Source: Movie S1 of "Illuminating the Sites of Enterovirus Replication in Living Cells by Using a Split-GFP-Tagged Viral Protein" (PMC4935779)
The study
The authors build a coxsackievirus B3 (CVB3) whose 3A protein, a small viral protein with a membrane anchor, carries a 16-residue piece of GFP (strand 11). The cells supply the rest of GFP (strands 1 to 10). Neither piece fluoresces alone; green appears only where they assemble. The aim is to follow 3A in living cells without antibody staining.

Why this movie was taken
It follows the viral protein and the Golgi apparatus in the same living cell. BGM (buffalo green monkey) cells stably expressing GFP strands 1 to 10 were transduced with mCherry-GM130 and infected with the tagged virus. Green is assembled 3A-GFP; red is mCherry-GM130, a cis-Golgi marker. It is a single cropped view, apparently the two colours merged, by confocal microscopy with a narrow pinhole, so parts of the cell outside the imaging plane are not seen. One frame every 5 min, from about 2 to 7.5 h after infection. Scale bar 10 µm.

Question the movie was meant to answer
How do the distribution and amount of 3A and the shape of the Golgi behave over the course of infection, and how do the two relate in space and time?

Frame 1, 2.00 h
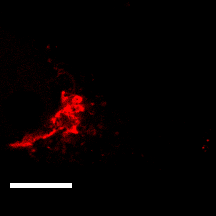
At 2 h the host cell's Golgi still looks largely intact, and assembled 3A-GFP is not yet detectable. mCherry-GM130 marks a connected ribbon that widens into a network of loops. GM130 is a golgin on the cytosolic face of the cis-Golgi, where it helps tether incoming ER-derived carriers and link stacks. The ribbon borders a broad area holding a faint, even haze of marker, probably the nucleus with diffuse, unbound marker in or around it. A round marker-free body about 6 µm across lies in that area against the ribbon. It could be a large nucleolus or a vacuole, and is too small to be the whole nucleus. The faint puncta around the ribbon may be carriers or small outlying Golgi elements.

CVB3 releases a positive-strand RNA that ribosomes translate directly into a polyprotein, which viral proteases cut into proteins including 3A. From other work, 3A inserts into membranes with its N-terminal part in the cytosol and recruits the host factors GBF1 and PI4KB, helping turn secretory-pathway membranes into replication organelles. Here, cytosolic GFP strands 1 to 10 should complement the tagged 3A as it accumulates.

Absence of signal does not mean absence of 3A: early copies may be too few, or the GFP chromophore not yet mature. The movie will test whether 3A first appears on this ribbon, and whether the Golgi breaks up before, with or after its accumulation.

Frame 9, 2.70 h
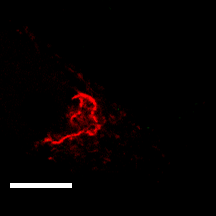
The Golgi keeps remodelling but remains a largely connected ribbon, so infection has not visibly broken it up by 2.7 h. The mCherry-GM130 network loosens from a compact knot into thinner, more open loops, while its long arm stays continuous. This is probably ordinary ribbon dynamics, with stacks sliding, fusing and separating along microtubules. The bright GM130 signal also drops by about a third since 2 h. The diffuse marker over the presumed nucleus dims even more, so bleaching or a small change in focal depth probably explains part of the thinning, and it need not mean loss of GM130 from the Golgi. The ribbon and the dark body beside it shift together by about 3 µm, which suggests movement of the cell or stage rather than the Golgi leaving the nucleus. Faint GM130-bearing puncta and short strands persist around the ribbon and do not clearly increase at its expense.

Assembled 3A-GFP is still not convincingly present: the few dim specks are scattered, mostly away from the ribbon, and may be detector noise. Viral translation is probably under way, but 3A remains below what this reporter can show.

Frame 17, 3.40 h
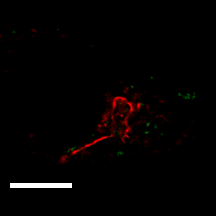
Assembled 3A-GFP has crossed the detection threshold, so the virus is now supplying enough 3A to follow. The first recurring spots form a small cluster far from the ribbon at about 2.9 h; puncta near the Golgi join from about 3.05 h and become more numerous by 3.3 h. This order resembles other work with this tagged virus, where peripheral foci usually come first, sit on ER-connected replication organelles and fail to appear when viral RNA synthesis is blocked [PMC6561026]. RNA replication is therefore probably under way here. 3A shows as discrete spots rather than a haze, as expected for a membrane-anchored protein gathering at local sites. Near the Golgi, many spots lie inside the loop or along its arm, usually beside GM130 rather than on top of it. They may be on ER, ER-Golgi intermediates or later Golgi membranes; this marker cannot tell them apart. The distant cluster could belong to this cell's periphery or to a neighbour.

The Golgi stays recognisable but is less connected: the arm's junction with the loop has thinned, its tip is separating, and short GM130 pieces line the loop's nuclear side. This may be early unlinking as 3A accumulates. However, bright GM130 is already about two-thirds lower than at 2 h and the diffuse marker has dimmed too, so bleaching or focus may exaggerate it.

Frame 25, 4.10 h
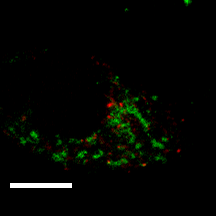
The Golgi ribbon has now come apart, while 3A rises from sparse puncta to the dominant signal. The break is fast: the GM130 loop and part of the arm survive to about 3.5 h, but by about 3.7 h they are mostly short pieces, then scattered puncta. Because the ribbon does not return through 4.1 h, a focus shift alone is unlikely, and the early unlinking suspected at 3.4 h gains support.

3A surges during the same minutes. The area it covers more than doubles between 3.40 and 3.48 h and is about four times larger by 3.66 h, mainly in and around the former loop and as strands beside the arm. By 4.1 h those strands are breaking into patches along the nucleus. GM130 fragments lie between or beside 3A patches and overlap them no more than chance predicts, so 3A membranes and cis-Golgi remnants look intermingled but distinct.

Sparse 3A thus precedes the collapse, but its surge in the Golgi region coincides with it, as reported elsewhere for CVB3 [PMC6561026]. Order does not prove cause. In other work, 3A made without other viral proteins disassembles the Golgi, probably by blocking GBF1/Arf1-dependent ER-to-Golgi transport [PMC6372799], and 2B also impairs secretory traffic [PMC7600424]. Replication organelles probably expand among the remnants, though 3A alone does not show RNA synthesis.

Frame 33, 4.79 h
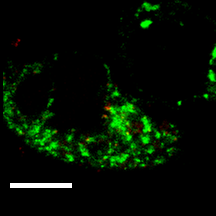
The cell is now in a phase of rapid 3A build-up, with no sign of Golgi reassembly. From 4.2 h onward, 3A patches brighten and merge into a nearly continuous perinuclear crescent, densest where the Golgi loop stood. The strand along its outer side breaks into patches by about 4.4 h. 3A also lines up across what looked like one 3A-free area, setting off a second dark oval. Faint diffuse GM130 marker is present in both parts, so a nuclear lobe, or a nucleus folded by the cytoplasm, is more likely than a vacuole. Replication probably feeds the rise by making more RNA to translate, but assembled GFP is very stable, so the signal mostly reports accumulated 3A.

GM130 remnants become dimmer. A few persist at the nuclear edge of the 3A mass, and faint marker fills 3A-poor pockets, possibly as unresolved vesicles or marker released from membranes. From about 4.4 h the puncta lie on 3A slightly more often than expected from the area 3A covers. This may be real contact, or remnants and 3A both collecting near the old Golgi site.

A neighbouring cell also accumulates 3A, in large clumps around its own dark interior. The distant cluster noted earlier may have been its own, but that cluster faded before these clumps appeared, so its owner stays uncertain.

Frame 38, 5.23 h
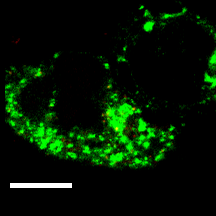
The infected cell is now consolidating its 3A-bearing membranes as well as adding to them. Where the Golgi loop stood, a loose meshwork of 3A packs by about 5.06 h into a dense juxtanuclear mass, and patches across the rest of the cytoplasm become brighter and more compact. Replication organelles probably multiply and cluster here; in other work, enterovirus membranes progress from single-membrane tubules to double-membrane vesicles around mid-infection, but this resolution cannot show that. The core looks near display saturation, so further 3A gain there may be hidden.

The Golgi does not recover. The larger GM130 remnants at the nuclear edge shrink to small puncta around the 3A mass, and faint marker persists in the 3A-poor pocket beside it. A few more puncta now overlap 3A, perhaps through real contact, or simply because crowded structures blur together.

The neighbouring cell also gains 3A, including a new strand along its margin by 5.23 h, still far patchier than in the main cell.

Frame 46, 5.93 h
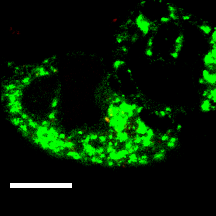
The two infected cells are now at different stages: the main cell mostly compacts 3A membranes already in place, and its displayed 3A levels off from about 5.7 h, while its neighbour's more than doubles between 5.23 and 5.93 h. Saturation may hide further gain in the main cell's core. There, patches fuse into larger masses around small 3A-free pockets, possibly vacuoles. A faint 3A haze settles at the nuclear edge beside the juxtanuclear mass from about 5.4 h, filling a dent in the nucleus. From the same time a dim, broken 3A line traces the far nuclear edge. Both may be ER, nuclear envelope or fine membranes too small to resolve.

The neighbour's peripheral clumps enlarge. Two 3A strands also emerge within its dark interior, faint from 5.3 h and then abruptly bright between 5.67 and 5.84 h. They flank a rounded space, so they may be membranes in cytoplasm between a vacuole or nuclear lobes; the jump is probably partly membrane or focus moving into the thin plane.

GM130 dwindles further, and no ribbon re-forms. Most remaining puncta, including the brightest at the nuclear edge, now coincide with 3A more often than the area 3A covers would predict. Cis-Golgi remnants may be caught among the 3A membranes, though crowding in a thin section can look the same.

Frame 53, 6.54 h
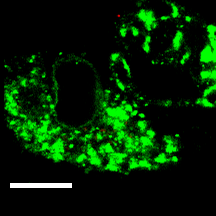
The main infected cell reorganises abruptly, probably because its plasma membrane has become leaky. Its 3A membranes and nucleus hold their form through 6.37 h. By 6.45 h the packed juxtanuclear mass has loosened into separate clumps, the dent in the nucleus has filled out into a smooth oval, and the dim, broken 3A line around it is a continuous rim about four times brighter. The nuclear outline then tightens further by 6.54 h. In the same 5 min step, the faint diffuse GM130 marker over the nucleus and cytoplasm disappears, while some membrane-bound specks stay. The neighbour changes far less and its GM130 punctum remains visible, so a whole-field focus or detector change is unlikely. In other CVB3-infected cells, lysis likewise disperses a soluble reporter and leaves a membrane-bound one [PMC7600424]. The diffuse signal was already weak and near the display floor, so leakage is likely rather than proven.

The rim suggests 3A in the nuclear envelope or adjoining ER, with which it is continuous. Contraction may sharpen it. The second dark oval now fills with 3A patches and gains no such rim. It held diffuse marker before, so it was probably a nuclear lobe or cytoplasm that has left the thin plane.

The 3A-overlapping GM130 remnant has nearly faded before the break; afterwards only faint specks remain, mostly between nucleus and 3A clumps. The neighbour gains 3A up to about 6.4 h, with thicker strands and clumps.

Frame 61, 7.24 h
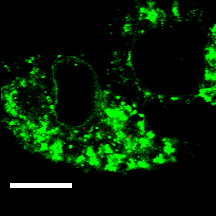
The neighbouring cell now goes through the abrupt change the main cell made at 6.45 h, about 40 min later. Its 3A strands and clumps keep their arrangement, with only small shifts, through 7.06 h. By 7.15 h the interior strands are gone, and a large, smooth, rounded void with a thin, patchy 3A rim has replaced them, probably its nucleus. Its in-plane 3A signal falls by about a third in that 5 min step, and by 7.24 h its marginal clumps have loosened too. Because each cell switches alone while the other holds still, the trigger is probably cell-autonomous: a late cytopathic collapse, perhaps membrane permeabilisation, that shifts nucleus and cytoplasm through the thin plane. This cell held no clear diffuse marker, so leakage cannot be tested in it. This revises the earlier vacuole-or-lobes reading: the strands probably lay in cytoplasm over, or folded into, one nucleus.

The main cell settles over about 20 min after its switch and from about 6.8 h is nearly frozen, with individual 3A patches keeping their shapes and places. Organelle motion has probably stopped, as expected in a dead, leaky cell, while membrane-anchored 3A stays put.

The main cell's faint GM130 specks persist without reassembly; the neighbour's lone bright GM130 punctum disappears with its collapse.

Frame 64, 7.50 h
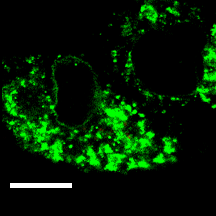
The neighbouring cell now settles into the same near-standstill as the main cell, which supports one late cytopathic sequence that each cell enters on its own schedule. Its 3A clumps still rearrange around 7.33 h, the marginal one opening into strands, but from 7.41 h most patches hold their places around a nucleus of steady outline, with only small shifts left. Directed organelle transport has probably failed through energy loss or cytoskeletal damage. Neither cell visibly gains 3A, so translation may have stopped, though saturated clumps could hide a small rise.

In the main cell, the 3A patches, nuclear rim and faint GM130 specks stay put, and no Golgi re-forms. Across the movie, sparse 3A puncta precede the fast ribbon break near 3.5–3.7 h, 3A surges in the Golgi region as the ribbon breaks, and most 3A accumulates afterwards. 3A lies beside GM130 during the break. From about 4.4 h until the late collapse, the fading remnants coincide with 3A more than expected by chance; the last specks no longer do. That order fits 3A contributing to Golgi loss, but cannot separate it from other viral proteins.

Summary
CVB3 RNA is translated into a polyprotein that yields 3A, a membrane-anchored protein. In other work, 3A recruits GBF1 and PI4KB and helps convert secretory membranes into replication organelles. Here, 3A lights up when its tag assembles with cytosolic GFP strands 1–10.

At 2 h the main cell has a connected GM130 ribbon and no detectable 3A. Sparse 3A puncta appear from about 2.9–3 h, first in a distant cluster and then near the Golgi, while the ribbon loosens and dims. The ribbon fragments rapidly at about 3.5–3.7 h, as 3A surges in the Golgi region. 3A then builds into a perinuclear crescent by 4.8 h and a dense juxtanuclear mass by about 5.1 h, as GM130 dwindles to specks. A neighbouring cell accumulates 3A later, in fewer, larger clumps.

At 6.45 h the main cell abruptly reorganises: its 3A mass loosens, a bright 3A rim outlines a smoother nucleus, and its faint diffuse GM130 marker disappears, so its plasma membrane has probably become leaky. The neighbour reorganises at about 7.15 h. Each cell then nearly stops moving.

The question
The movie answers this partly. For one Golgi-marked cell, the sequence is clear: intact ribbon without 3A (2.00 h), sparse 3A beside a still recognisable ribbon (3.40 h), ribbon loss together with a 3A surge by about 3.7 h, then abundant 3A among GM130 remnants (5.23 h) and no reassembly (6.54 and 7.50 h). Most 3A accumulates after the break. 3A and GM130 overlap no more than chance during the break. From about 4.4 h until the collapse, remnants lie on 3A more often than its area predicts, by contact or by crowding in the same region.

Cause remains open. 3A made without other viral proteins can disassemble the Golgi in other work [PMC6372799], but other viral proteins act here too, and chromophore maturation delays detection. Display saturation, a thin plane and GFP stability limit measures of late 3A amount. Without other compartment markers, the membranes carrying 3A cannot be identified; correlative electron microscopy elsewhere places first foci on ER and later ones on trans-Golgi membranes [PMC6561026].

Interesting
1. Each cell reorganises abruptly, about 40 min apart, then nearly stands still. In the main cell, diffuse marker disappears in the same 5 min step while some bound specks stay, which points to membrane permeabilisation. I am fairly confident the switch is cell-autonomous and moderately confident of leakage, because that signal was weak. Test with a membrane-impermeant dye, a bright soluble reporter, an ATP sensor and volumetric imaging, with and without necroptosis or caspase inhibitors.

2. GM130 signal fades from the start, by about two-thirds before the ribbon breaks, and keeps fading afterwards. The diffuse marker dims early too, so bleaching or focus probably contributes; detachment, degradation or dispersal may add later. I am sure of the fading, but not of true loss. Test with summed z-stacks, uninfected bleaching controls, blots, fractionation and a second Golgi marker.

3. A dim, broken 3A line traces the nucleus from about 5.4 h and becomes a continuous rim, about four times brighter, at the late switch. 3A may enter the nuclear envelope or adjoining ER earlier, with contraction or focus sharpening it. I am confident of the rim, but unsure of its origin. Test with lamin and ER markers, z-stacks and correlative electron microscopy before and after the switch.

